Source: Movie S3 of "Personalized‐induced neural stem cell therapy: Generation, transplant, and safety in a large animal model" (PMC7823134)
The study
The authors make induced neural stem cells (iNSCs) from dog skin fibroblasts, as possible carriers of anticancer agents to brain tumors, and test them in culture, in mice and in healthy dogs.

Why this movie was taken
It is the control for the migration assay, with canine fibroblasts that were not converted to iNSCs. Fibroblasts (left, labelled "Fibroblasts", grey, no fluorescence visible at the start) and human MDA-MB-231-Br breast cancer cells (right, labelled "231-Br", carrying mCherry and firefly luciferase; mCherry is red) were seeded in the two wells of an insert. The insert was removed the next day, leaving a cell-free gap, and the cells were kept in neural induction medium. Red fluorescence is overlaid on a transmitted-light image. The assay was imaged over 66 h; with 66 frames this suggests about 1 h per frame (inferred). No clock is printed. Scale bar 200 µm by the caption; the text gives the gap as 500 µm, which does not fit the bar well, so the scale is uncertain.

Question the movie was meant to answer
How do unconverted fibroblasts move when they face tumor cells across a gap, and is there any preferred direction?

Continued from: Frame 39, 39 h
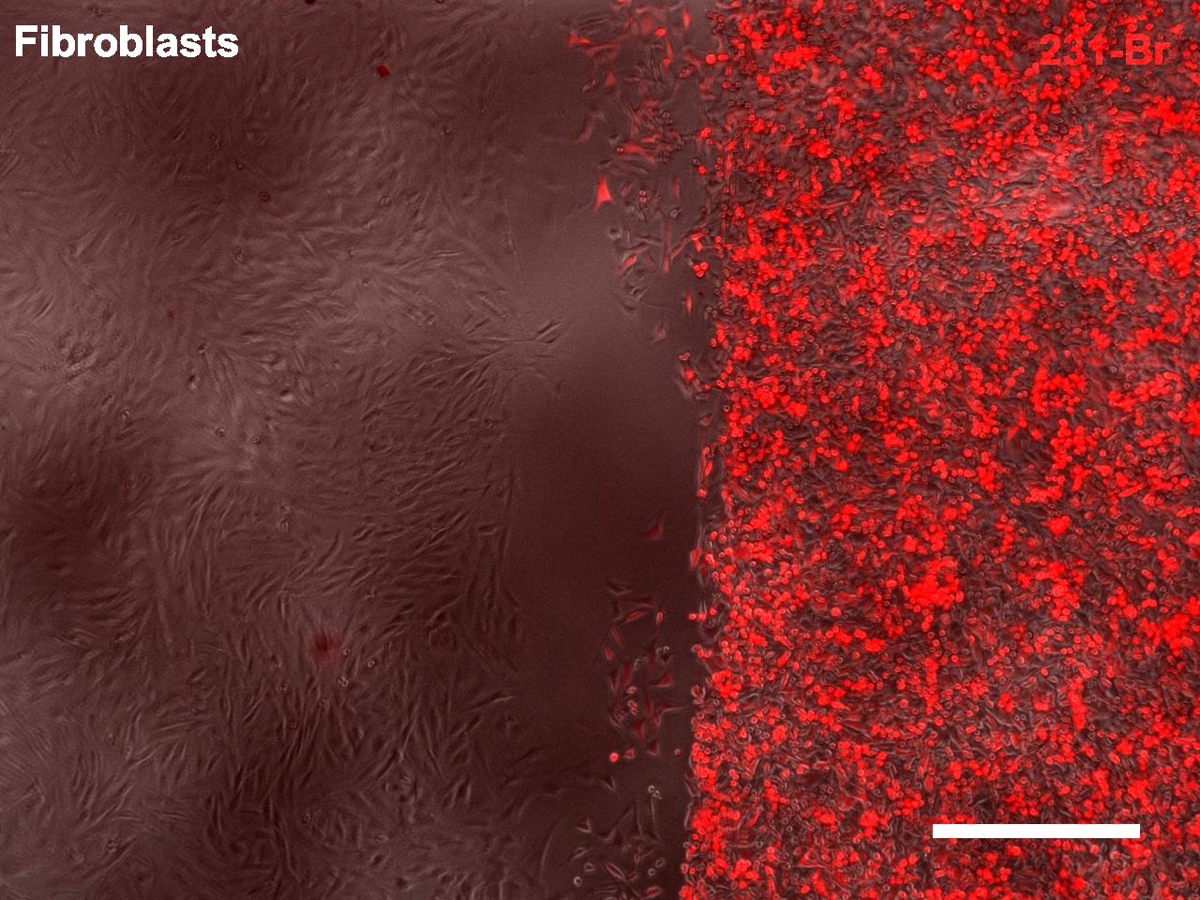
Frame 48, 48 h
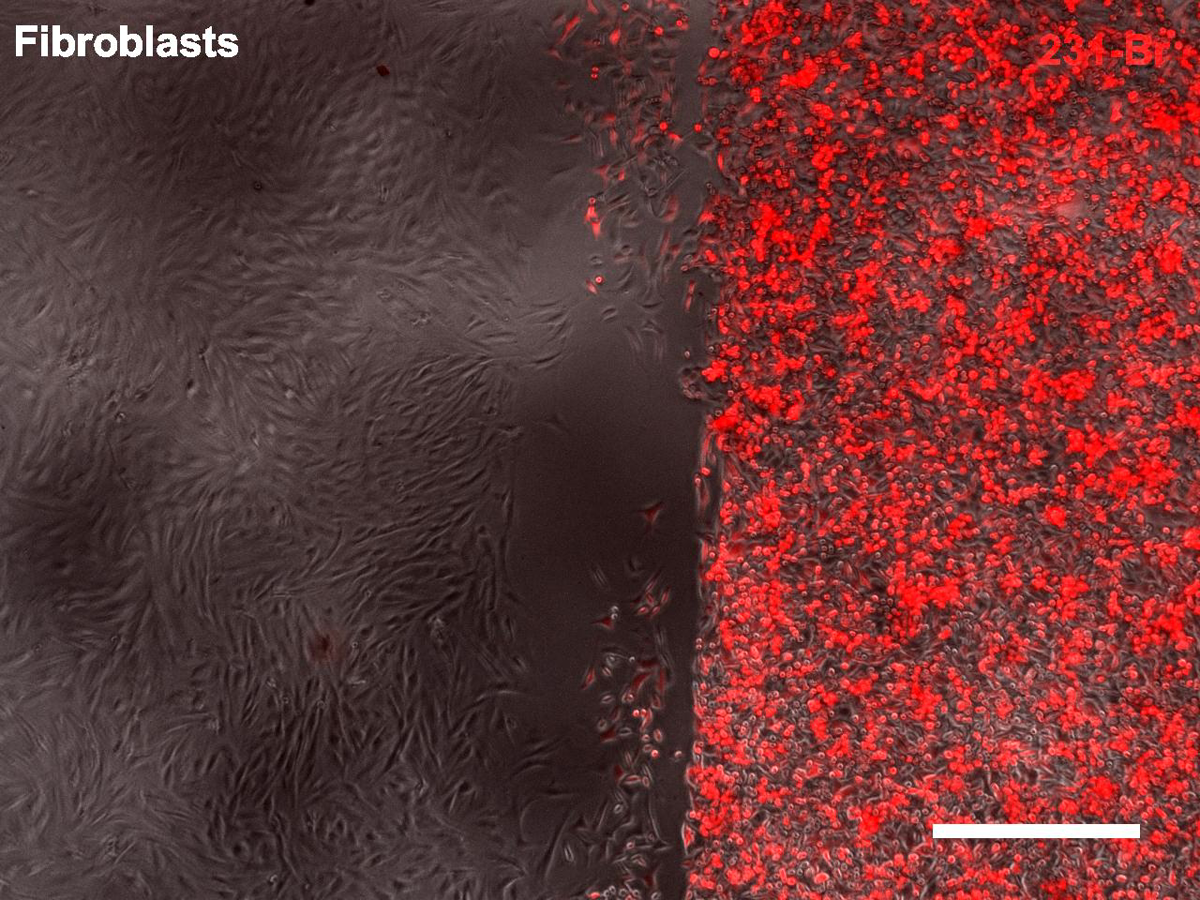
The upper 231-Br island is growing by division as well as by crawling. The mCherry-bright triangle rounds into a sphere by about 42 h and within two to three hours gives several bright lobes that become separate, respreading cells, as expected of mitosis; its earlier slowing may have been preparation for division as much as contact or undecided steering. A second mCherry-bright cell at the island's edge rounds at about 45 h and becomes a touching pair an hour later. Dimmer rounded pairs nearby suggest more divisions. The island extends farther along the gap and its foremost cells advance by up to a cell length. The lower island also fills and edges forward, while the lone cell in the middle barely moves. A bare strip persists behind the islands, and the tumor border locally draws back, opening a small pocket, perhaps as contractile cells lose adhesion.

The fibroblast stream is advancing again. Several spindle cells now lie abreast in it, it reaches about a third of the way across, and its upper cells bend toward the lower corner of the tumor island. The bend could reflect attraction, or cells following one another over substrate already occupied. The cell that left the stream at 33 to 34 h has wandered mostly along the gap, gaining little toward the tumor side. Most of the margin still makes no coordinated advance.

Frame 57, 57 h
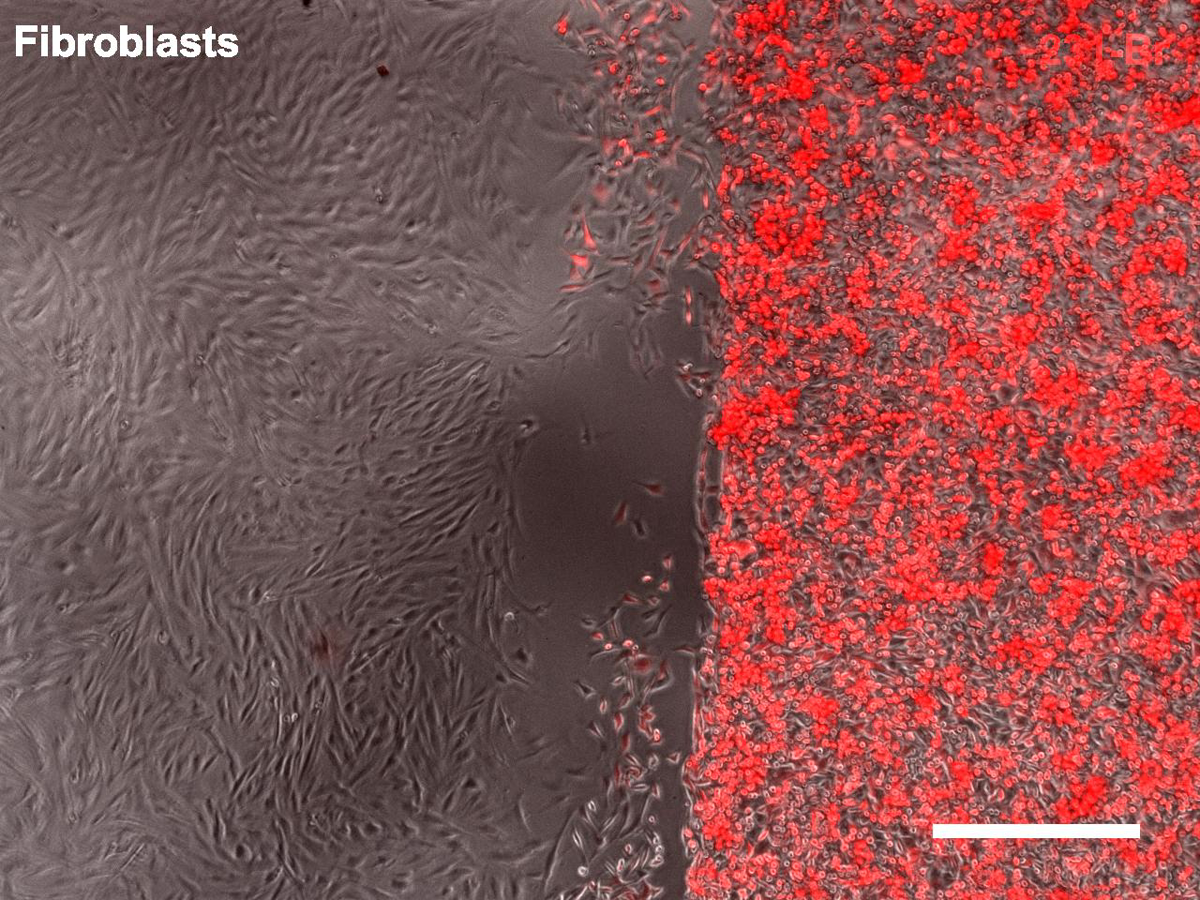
The fibroblast stream and the upper tumor island now meet. By about 51 to 54 h spindle cells run with little or no break from the fibroblast sheet to the island's nearest corner, and one cell of the recently divided mCherry-bright pair crawls in beside them; some dim cells at the junction could be tumor cells. Above the stream, broad, flat fibroblasts also extend up to the island. Growth of the island toward them contributes as much to this closure as fibroblast crawling, so it does not by itself show attraction.

The 231-Br cells keep proliferating in the gap. The lone cell in the sparse middle stretch rounds at about 50 h, is a bright pair at 51 h and has become two separate cells by 52 h, which fits division; a third cell joining them by 57 h comes from the lower island. The bright cells at the upper island's front stretch into long spindles by 55 h and then shorten again, still repolarizing. Cells partly fill the strip behind that island, while the lower island mainly rearranges. The mCherry-bright clumps in the crowded layer coarsen further.

Along the middle stretch the fibroblast margin still holds. The isolated spindle cell that came from the stream creeps slowly there without approaching the tumor border much, and near the lower end a few fibroblasts begin to extend ahead of the sheet.

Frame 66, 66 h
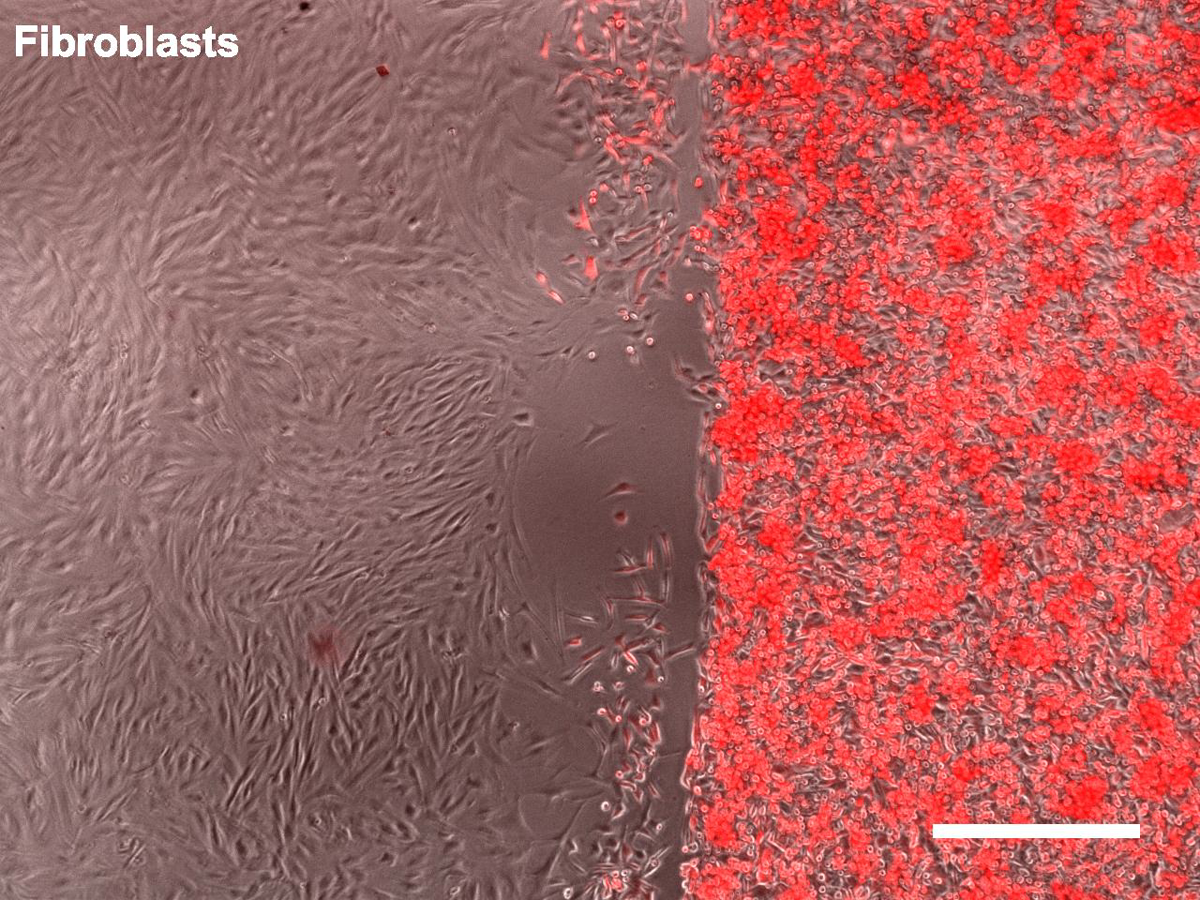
At the end of the assay fibroblasts and tumor cells face each other at close range along much of the gap, and only the middle stretch stays open. The tumor cells have done most of the invading, but the fibroblasts are no longer a uniform, stable margin: the stream and the flat cells above it abut the upper island, and near the lower end sparse, long or broad fibroblasts have entered and reach the lower island between about 60 and 66 h. In the middle stretch, which has few invaders, the margin has gained only about a tenth of the gap over the whole assay. One mCherry-bright cell pair works its way diagonally in among the fibroblasts of the stream, then barely advances; contact could be stopping it.

Lower-island cells lengthen into thin spindles and fill part of the middle stretch. Of the lone cell's probable daughters, one crawls about a cell length toward the fibroblasts while the other stays and rounds. Cells below the upper island also round, through division or weakened adhesion. The bare strip persists, so invasion never became a continuous advancing front. The stronger mCherry after 61 h comes with a haze over the fibroblasts, so it does not show induced expression.

The isolated spindle cell spreads and hardly moves. Fibroblast entry is clearest where tumor islands are close, which could mean local attraction or shared favourable substrate; this field alone cannot separate them.

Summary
Two adherent populations border free substrate, where crawling generally depends on front-rear polarity, integrin grip and release from neighbours. The 231-Br cells are packed in a crowded layer with rounded, weakly anchored cells on top; the fibroblasts form a flat sheet of aligned spindle cells. Neither moved detectably in the first 3 h. From about 8 h single tumor cells left their border, reaching about a fifth of the gap by 12 h and half by 21 h. By 30 h they formed loose islands beyond a bare strip, then filled and extended them through intermittent crawling and divisions (several at 42-52 h), while the main border barely advanced. Meanwhile mCherry-bright cells in the crowded layer gathered into larger clumps. The fibroblasts started later and only locally: one cell left the sheet at about 14-15 h, and a tapered stream grew to about a quarter of the gap by 30 h and a third by 48 h, meeting the upper tumor island at about 51-54 h. Other fibroblasts reached the lower island by 60-66 h. The middle stretch of the margin gained only about a tenth of the gap.

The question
Unconverted fibroblasts move slowly and unevenly, as single cells and one stream; there is no coordinated front, and the tumor cells do most of the gap narrowing. The movie answers the question partly. Weak, local movement is clear from comparing 0, 21, 30, 48 and 66 h, but preferred direction is not settled. One cell that left the stream crawled mainly along the gap, which fits undirected wandering, while the stream bent toward the upper island and later entrants lie near islands, which allows a weak local bias. Free space also lies in the tumor direction. In the paper's companion movie of fibroblasts without tumor cells (Movie S1), the margin also creeps outward, very roughly by a quarter of this gap's width over a recording of similar length, with single cells leaving it, so tumor cells are not needed for such entry. That sheet starts sparser and more ragged, so matched wells and tracked cells would be needed. Absolute speeds cannot be given with the uncertain scale.

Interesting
1. A narrow bare strip persists between the tumor border and the islands from 30 to 66 h. Cells crossed it but few settled, perhaps because the insert altered the substrate there, or because a few founders divided beyond it. The strip is certain, its cause is not. Test by staining matrix along the insert footprint and tracking nuclei.

2. Fibroblasts end up meeting the tumor islands at both ends of the gap, while the middle stretch stays emptiest of both populations. This could mean local signalling, contact through thin processes (one seems to touch a tumor cell at 37-39 h), or shared substrate differences; the stream began opposite few invaders, and the islands also grew toward the fibroblasts. Confidence in attraction is low. Test with labelled fibroblasts, repeat fields, and matched tumor-free or conditioned-medium controls.

3. The mCherry-bright clumps coarsen from 21 h onward. They could be aggregating, poorly anchored cells or growing bright clones. Coarsening is fairly sure, though brightness and focus changes exaggerate it; the mechanism is open. Test with mixed-colour tumor cells, division and death markers, and gentle washing.

